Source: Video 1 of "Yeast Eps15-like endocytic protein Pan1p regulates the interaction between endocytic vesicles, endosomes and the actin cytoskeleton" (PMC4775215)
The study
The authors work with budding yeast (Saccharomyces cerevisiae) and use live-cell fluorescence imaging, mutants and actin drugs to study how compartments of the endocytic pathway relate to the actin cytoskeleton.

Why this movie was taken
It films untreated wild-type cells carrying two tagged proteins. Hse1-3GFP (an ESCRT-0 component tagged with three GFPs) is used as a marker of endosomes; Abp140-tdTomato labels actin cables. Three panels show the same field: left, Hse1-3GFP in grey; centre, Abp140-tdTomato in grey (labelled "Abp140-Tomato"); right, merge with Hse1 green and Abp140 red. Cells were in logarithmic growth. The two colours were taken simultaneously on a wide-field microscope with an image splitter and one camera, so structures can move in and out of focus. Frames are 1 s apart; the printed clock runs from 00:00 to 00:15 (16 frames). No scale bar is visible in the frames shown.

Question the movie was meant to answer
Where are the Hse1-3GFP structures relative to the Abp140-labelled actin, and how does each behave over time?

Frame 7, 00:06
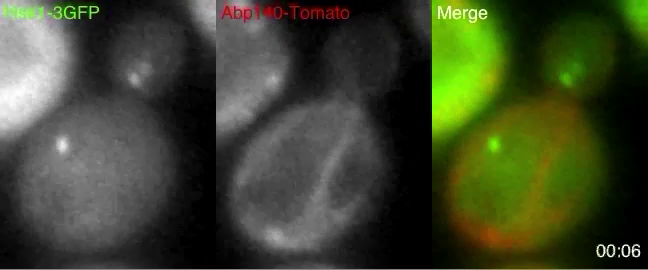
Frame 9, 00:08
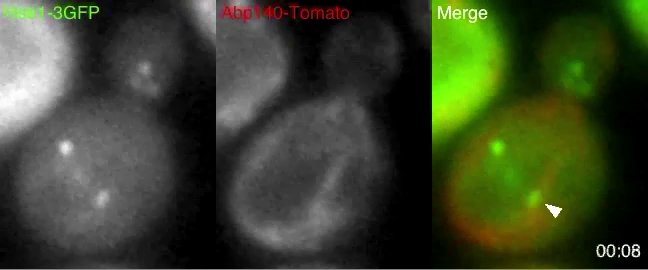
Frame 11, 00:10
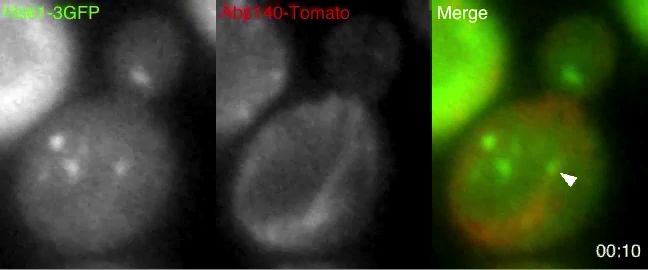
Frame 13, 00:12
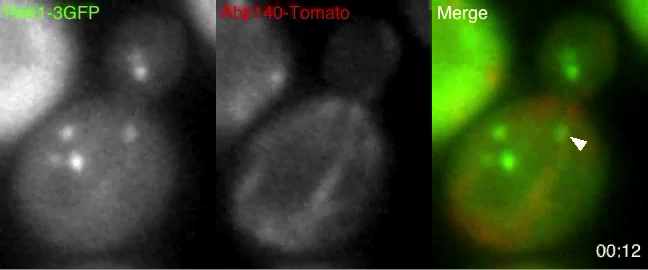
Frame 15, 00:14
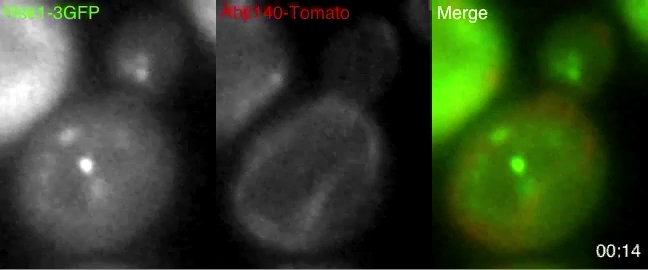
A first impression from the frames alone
The budward run is a short burst at steady speed between two near-stops. Frames: the endosome moves only about 0.2 µm in the first second, then makes two successive steps of roughly 0.9 to 1 µm, then about 0.3 and 0.2 µm (5 µm mother assumed). Averaging to about 0.6 µm/s hides this pause-run-pause pattern. Two similar large steps in nearly the same direction followed by a sudden stop resemble an engaged then disengaged transport state. The run opposes the bud-to-mother cable extension known from other work. Inference: engagement of a motor or of a moving filament. One track at 1 s sampling cannot separate these from an identity switch.

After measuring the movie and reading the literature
An endosome dashes budward, then stops
In one yeast mother cell, one endosome sits nearly still, covers about 1.6 micrometres toward the bud in two seconds, starting beside an actin cable, and then halts; blur within the frames suggests it moved unevenly, but this is a single track and nothing shows what drives it.

What cannot be tested comes first: this is one run of one endosome in one cell, in 2D at one frame per second, with no motor perturbed. Cause and generality are untested, and an attempt to measure cable sliding failed.

The change of pace is real in the pixels. Fitted steps from frame 9 to 14 are about 0.17, 0.78, 0.75, 0.20 and 0.14 µm, using the paper's scale bar for the same field. The other trackable spots in this mother never moved more than 0.28 µm in a second (25 steps, median 0.125). The two large steps, both toward the bud, stand out; the 'near-stops' around them are ordinary jitter. The first reader's sizes were 15-20% too large.

Is it one endosome? Geometry cannot say: 71% of random-position simulations contain a similar double hop. Blur is more informative. Frame 10 has a tail pointing forward and frame 12 one pointing back; only 1 of 262 control measurements around other spots reaches that strength. The tails do not peak where a compression ghost would, and similar smears appear in the published Figure 3F. I put a single moving object at 78%.

'Steady speed' is not supported. Frame 11, in mid-run, is as compact as the resting frames, whereas frame 12 fits a 24-px streak. Injected 24-px streaks were never mistaken for compact spots (0 of 200). Uneven, stop-and-go motion is therefore plausible, but exposure time is unknown, depth motion could mimic pauses, and another fit gave frame 11 a weak tail, so I hold this at even odds.

The endosome touches the cable ridge in three of six frames (9-11), then leaves the visible ridge. Direction favours type V myosin, which moves yeast cargo at up to 1-3 µm/s. Against this, the authors cite evidence that early endosome motility does not need Myo2/4. No such run appeared in three drug-treated or mutant cells, but CK-666 gave only nine steps.

The source paper shows this very run in Figure 3F and plots one-second velocities with a fast tail. In the text and Figure 3 supplements read, it does not score pauses, runs or direction. Its five panels match frames 9-13, four seconds rather than the labelled five. Pause-and-run motion on yeast actin is already known for meiotic telomeres. What is left as new is one budward, uneven endosome track, worth faster 3D imaging in myo2 mutants.

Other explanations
1. Identity switch, different endosomes entering focus (about 13%). For: spots appear and vanish elsewhere; random-position null gives at least one similar double hop in 71% of simulations (real detections give 6, some likely cross-links between the other spots). Against: matched tails that occur in only 1 of 262 control measurements, connected green kymograph.
2. Endosome carried by a moving or bending cable (about 25% as the driver, compatible with one object). For: cable changes shape; spot leaves the visible ridge in frame 12. Against: no cable feature seen to move with it, but that measurement failed.
3. Diffusion or jitter (under 4%): control maximum 279 nm against about 780 nm twice; only 25 control steps.
4. Codec ghosting or splice (about 5%): no drift or repeats, tails do not peak at the frame-11 position, similar smears in Fig 3F.
5. Motion in depth producing the apparent pauses: the spot dims in frames 12 and 15; cannot be excluded.

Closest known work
Nearest: PMC4775215 (opened), which displays this same run as movement on a cable. Left over: its budward direction and its uneven kinetics, from one track.
PMC8656277 (opened): meiotic telomeres show pauses, then rapid straight Myo2/actin motion, about 0.5 µm per 500 ms; cites Myo2 motion up to about 1-3 µm/s. Same pause/run form; different cargo and cell stage.
PMC9671497 (opened): Myo2 carries secretory vesicles along cables at about 3 µm/s. Different compartment, faster.
PMC8628263 (opened): endocytic vesicles move with cable flow at the same velocity and direction. Different cargo.
PMC5045159 (opened): proposes Myo2 vesicular transport of prion aggregates; not endosome kinetics.
Huckaba 2004 and Toshima 2006, the papers most likely to contain budward endosome runs, were searched for but not found or opened.

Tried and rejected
Red kymograph cross-correlation for cable flow: shifts from -11 to +15 px, low correlation mid-run, uninformative. Random-position linking null: did not exclude chance linking by geometry; counts against using geometry alone. NNLS occupancy lengths: contaminated by background and a later lower spot; only local weights used. Instantaneous speed bounds of 1-2 µm/s from tail fractions: dropped, because nearly still frames also return tails in that fit. The injection test used simplified PSFs; injected compact spots also read as 6-12 px, so 12 px means 'not visibly moving', not a measured streak. First reader's 5 µm scale replaced by the figure scale bar.

